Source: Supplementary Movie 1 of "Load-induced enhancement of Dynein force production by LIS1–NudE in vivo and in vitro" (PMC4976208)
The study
The authors hold moving lipid droplets in an optical trap inside living COS1 cells, and after purification, and measure the forces made by the microtubule motors dynein and kinesin and the part played by dynein regulators.

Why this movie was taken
It is a control on the tracks along which droplets travel. Untreated COS1 cells were filmed live by TIRF microscopy in one green channel. The supplied caption describes trapped droplets and does not fit the frames; from the text and the look of the frames, green is most likely Tubulin Tracker, a live dye for microtubules. The paper's other such movie uses EB1-GFP, which marks growing plus ends, and this cannot be fully excluded. Single panel. The printed clock runs from 00:00 to 00:49, probably min:s, over 100 frames (about 0.5 s apart), although the methods give 2 s intervals. Scale bar probably 5 µm (3 µm if EB1-GFP).

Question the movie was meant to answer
How are the microtubules arranged in the cell, and does their position change, if at all, during the recording?

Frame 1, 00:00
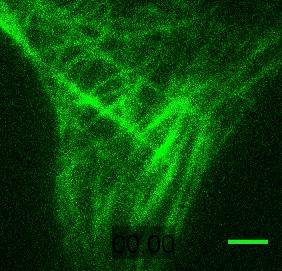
This COS1 cell, a fibroblast-like monkey kidney line, is holding its microtubules in an ordered array, the track system on which its lipid droplets travel. Each microtubule is a polar polymer of tubulin. In cells like this, minus ends generally gather near the centrosome and plus ends point outward, so dynein pulls a droplet inward and kinesin pulls it outward. A trap measures motor force cleanly only if the track holds still; a track that slides or bends would add its own movement to the droplet's. The movie tests that in an untreated cell.

At the start, the network takes two forms. In the broad part of the cell, fibres cross in an open mesh, while in the tapering extension they run nearly parallel along its length, an arrangement that would direct transport along that axis. One strong band follows the cell margin, then continues inward to meet another at an angle. The thickest bands are over a micrometre wide if the bar is 5 µm, so they are probably bundles of microtubules. Long, continuous labelling favours the tubulin dye over EB1, which would mark short comets at growing ends. TIRF shows only tracks near the coverslip, and one frame cannot reveal polarity or movement.

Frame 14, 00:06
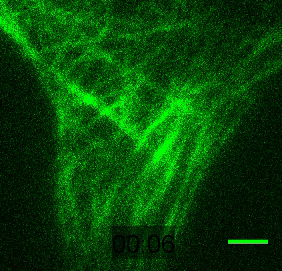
The cell keeps its main microtubule bundles in place over these six seconds, and its thinner fibres barely move either. The margin band, the angled junction where it meets its neighbour and the parallel tracks of the extension hold their courses to within about a tenth of a micrometre, with no sustained sliding or sweeping. Bundling probably explains this: crosslinked microtubules resist bending far better than single ones, and attachments to the cortex or other cytoskeleton could add support.

The open mesh keeps its layout too. Fibres form an arch over one gap, thin straight strands divide that gap, and another fine strand bridges the gap beside the angled bundle; all are still present at 00:06. One fine fibre meets the margin band at a steep angle and continues faintly on its other side, so it probably crosses the band rather than branching from it. Single microtubules in cells are commonly bent by motor and actomyosin forces, but little of that shows here yet. The persistence of long fibres, with no travelling comets, further supports tubulin dye over EB1.

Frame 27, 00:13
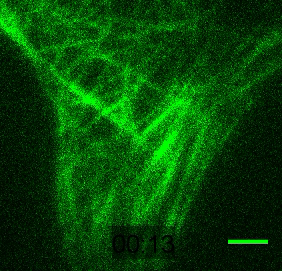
The cell still keeps its main tracks fixed but loses one fine fibre from the mesh. Between about 00:10 and 00:12 the strand bridging the gap beside the angled bundle disappears, and signal there falls by about a quarter while the neighbouring gap under the arch does not change. The fibre may have depolymerized, been swept against a neighbouring fibre, or risen out of the thin TIRF layer; this label cannot separate them.

After 13 seconds the margin band, the junction and the extension tracks remain on their courses to about a tenth of a micrometre, so no bulk flow is carrying the array along. The angled bundle's short tail beyond the junction has weakened since about 00:06 but is still there. In the mesh, the arch present from the start becomes more distinct along its top. Such curves probably reflect fibres buckled by motors or confined by other structures, perhaps an organelle, though none is labelled. A droplet on a main bundle would have a near-stationary track; one on a thin mesh fibre might lose its track within seconds.

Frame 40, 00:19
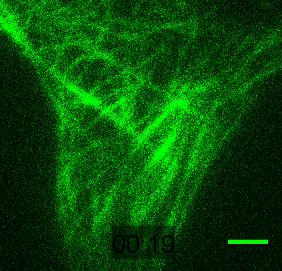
The cell still holds its main tracks in place, and no new fibre is lost from the mesh. The margin band, its junction with the angled bundle and the extension tracks keep their courses, so at 19 seconds there is still no bulk flow. The short, intense segment beside the angled bundle shifts by less than about a tenth of a micrometre. A growing plus end, at the 0.1-0.3 µm/s typical of mammalian cells, would have advanced roughly 1-2 µm, so this is probably a stable bundle or overlap of microtubules rather than an EB1 comet.

The arch in the mesh stays complete, and its top is at its most distinct around 00:13-00:18. The gap beside the angled bundle remains open, so the strand that bridged it has not come back into the TIRF layer. That weakens a brief height fluctuation as the explanation and leaves depolymerization or a lasting shift in position. The angled bundle's tail beyond the junction persists at its lower level.

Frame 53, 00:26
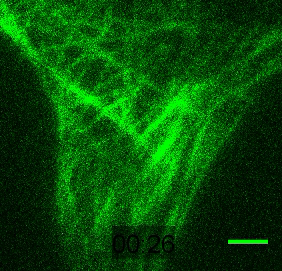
The cell is still holding its main bundles where they were, while fine fibres shift slightly around them. By 26 seconds the angled bundle, the junction and the extension tracks keep their courses to about a tenth of a micrometre. The short intense segment beside the angled bundle stays put for another seven seconds, strengthening the case for a stable bundle or overlap over an EB1 comet.

The mesh arch and the thin strands beneath it persist throughout. The fibre crossing the margin band runs on both sides of it, as expected of a separate microtubule or thin bundle passing over or under. For a droplet, such a crossing could offer a second track, although no cargo is labelled here. On the flank of the extension continuous with the margin, a fine fibre lying across the long tracks stands out more than it did at the start, and another nearby has moved sideways by roughly 0.2 µm. Such fibres are probably bent by motors or pushed by neighbours; settling toward the coverslip could also make one brighter.

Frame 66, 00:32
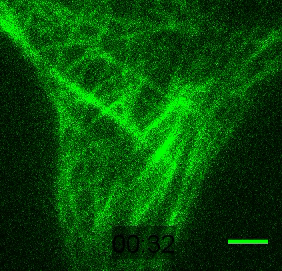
The cell still holds its track layout, and by 32 seconds the angled bundle, junction and short intense segment lie within about a tenth of a micrometre of where they were at 00:26. The margin band has begun to creep toward the mesh, by less than 0.1 µm. This continued stability again suggests that the bundles are stiffened or anchored, though slow creep of the array, the whole cell or the stage is not excluded.

The thin fibre crossing the margin band is visible on both sides of it and stands out best from about 00:23 to 00:30. That strengthens the reading of a separate microtubule or thin bundle rather than a branch, though passing over and physical linkage look alike here. In the extension, the fine tracks along the edge farthest from the margin band stay separate and keep their spacing. The cell therefore keeps distinct parallel tracks right up to that edge, which would let droplets move along the extension side by side.

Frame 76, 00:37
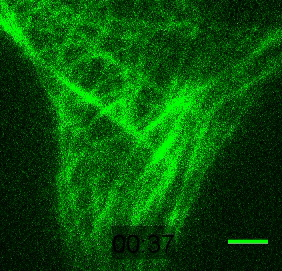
The cell goes on holding its track system nearly still. The angled bundle and junction stay within about a tenth of a micrometre of their 00:32 positions, while the margin band continues a creep toward the mesh of only several nanometres per second. The short intense segment has now kept its place for most of the recording, whereas a plus end growing at typical speeds would have travelled several micrometres, so an EB1 comet is very unlikely there.

The mesh keeps its layout too: its arch remains, and the thin fibre still crosses the margin band. Along the opposite margin of the cell, a peripheral bundle whose fibres had lain slightly apart becomes tighter and brighter from about 00:33. Its microtubules may have drawn together or settled toward the coverslip.

In COS1 cells dynein raises its force and holds it longer over successive pulls on a trapped droplet (PMC6335402), so the track must be still over repeated attempts, not just one. Creep this slow would probably add little within a single pull, although submicrometre jitter remains possible.

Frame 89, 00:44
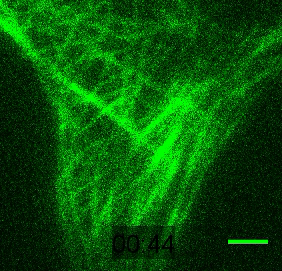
The cell still holds its main tracks on their courses, but a slow creep is building up. Since about 00:19 the margin band and the fibre crossing it have moved roughly 0.2 µm in the direction of the mesh, a few nanometres per second, whereas the extension tracks have moved less than 0.1 µm. The broad part therefore shifts slightly more than the extension, which suggests gentle cell contraction or slow relaxation of the array rather than stage drift alone; nothing here reports the force.

The short intense segment keeps its place. A dimmer fibre continues from it to the inner end of the angled bundle, as it has from the start, with no sustained lengthening; the segment is probably the densest stretch of a longer bundle. The mesh arch persists unchanged at 00:44. On the extension flank continuous with the margin, a fine fibre has moved sideways by about 0.3 µm and the strand lying across the long tracks is clearer still. Thin fibres thus shift more than bundles, as expected if they are more easily bent.

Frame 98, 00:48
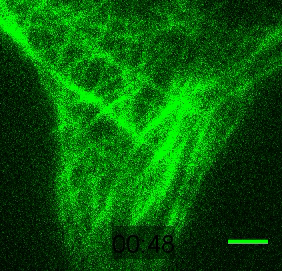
The cell ends the recording with its track layout essentially where it began. The margin band, the angled bundle, their junction and the extension tracks stay within about a tenth of a micrometre of their 00:44 positions, so cargo on these bundles would have had a nearly still track throughout. The mesh arch also persists to 00:48, so its fibres have not disassembled, while the gap that lost its bridging strand stays open.

At 00:48 the short intense segment and the angled bundle look broader and joined. The whole labelled cell brightens by about a tenth at this moment, with no change outside it, and the brightest bundles saturate, so the broadening is a change of illumination, focus or cell height rather than polymer growth.

Fixed bundles can still hide turnover, because individual microtubules may grow or shrink inside them. Tubulin Tracker Green is itself a fluorescent Taxol (PMC6994698), and taxanes stabilize microtubules, so the dye could have damped some dynamics.

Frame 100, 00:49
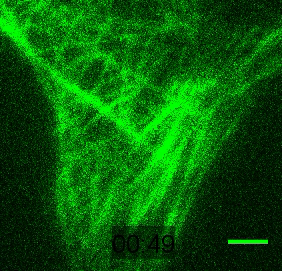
The cell makes no lasting change to its track layout in this last second. Its margin band, angled bundle and junction shift together by roughly 0.1 µm, back toward their earlier positions, and the extension by slightly less. Because this step is sudden, shared by most of the field and follows the brightening of the cell, it is probably a small movement of the cell, stage or focus rather than motors sliding the tracks. In the mesh, the gap under the arch still holds the thin strands that have divided it all along, and no new microtubule can be made out.

Over 49 seconds, then, this untreated cell kept a crossed mesh and near-parallel bundles that moved by about 0.2 µm or less, lost one fine mesh strand and let others shift locally. Large track movements are therefore unlikely to confound force measurements on such bundles, although the movie cannot exclude nanometre-scale motion or hidden turnover, and shows neither cargo nor a trap pulling on the tracks.

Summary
Microtubules are the tracks along which dynein and kinesin carry lipid droplets, so a trap reads motor force cleanly only if they hold still. This untreated COS1 cell arranges them as a crossed mesh in its broad part and near-parallel bundles along its tapering extension. A thick margin band meets an angled bundle near the base of the extension. From 00:00 to 00:49 these main tracks keep their courses. After about 00:19 the margin band creeps roughly 0.2 µm toward the mesh, a few nanometres per second, while the extension moves less than 0.1 µm; in the last second most of the field steps back by about 0.1 µm, probably a movement of cell, stage or focus. Crosslinking and anchorage probably stiffen the bundles.

The thin fibres change more. A strand bridging the gap beside the angled bundle disappears at 00:10-00:12 and does not return. Fine fibres on one flank of the extension shift sideways by 0.2-0.3 µm. The arch in the mesh, the strands under it and the fibre crossing the margin band persist from start to end.

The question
The movie answers the question partly. Arrangement is clear near the coverslip: mesh in the broad part and near-parallel tracks in the extension, visible at 00:00 and still present at 00:49. Position is also clear, because the margin band, angled bundle and junction lie within about 0.2 µm of their starting courses at 00:13, 00:32, 00:44 and 00:49. Thin fibres do change locally, as at 00:10-00:12 and 00:44. Tracks on main bundles would therefore add little drift within a single pull. The movie cannot show polarity, nanometre motion, turnover inside bundles or tracks above the TIRF layer. It is one cell with no trap pulling. The label is almost certainly the tubulin dye, since the study's EB1-GFP movie shows short separate comets instead of continuous fibres. That dye, if the common Tubulin Tracker Green, is a fluorescent Taxol (PMC6994698), so stability may be partly imposed.

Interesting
1. The margin band and angled bundle meet at a sharp junction that holds to about 0.2 µm (00:00-00:49). The cell may anchor two bundles there, perhaps at an adhesion or actin structure. Confidence in the fixed position is high; in anchorage, low. Co-imaging actin and paxillin, then cutting one bundle by laser, would test this.

2. One mesh strand vanishes within about two seconds (00:10-00:12) while its neighbours stay. It could have depolymerized, moved against another fibre or left the TIRF layer. Confidence in the loss of signal is high; in the cause, low. Labelled tubulin with EB1, plus alternating TIRF and widefield imaging, would separate these.

3. Thin fibres shift while bundles stay nearly still, so droplets may meet tracks of different compliance. Confidence is moderate for the contrast, low for any effect on transport. Tracking labelled droplets with both track types, and repeating with a non-taxane label, would test this and check for stabilization by the dye.

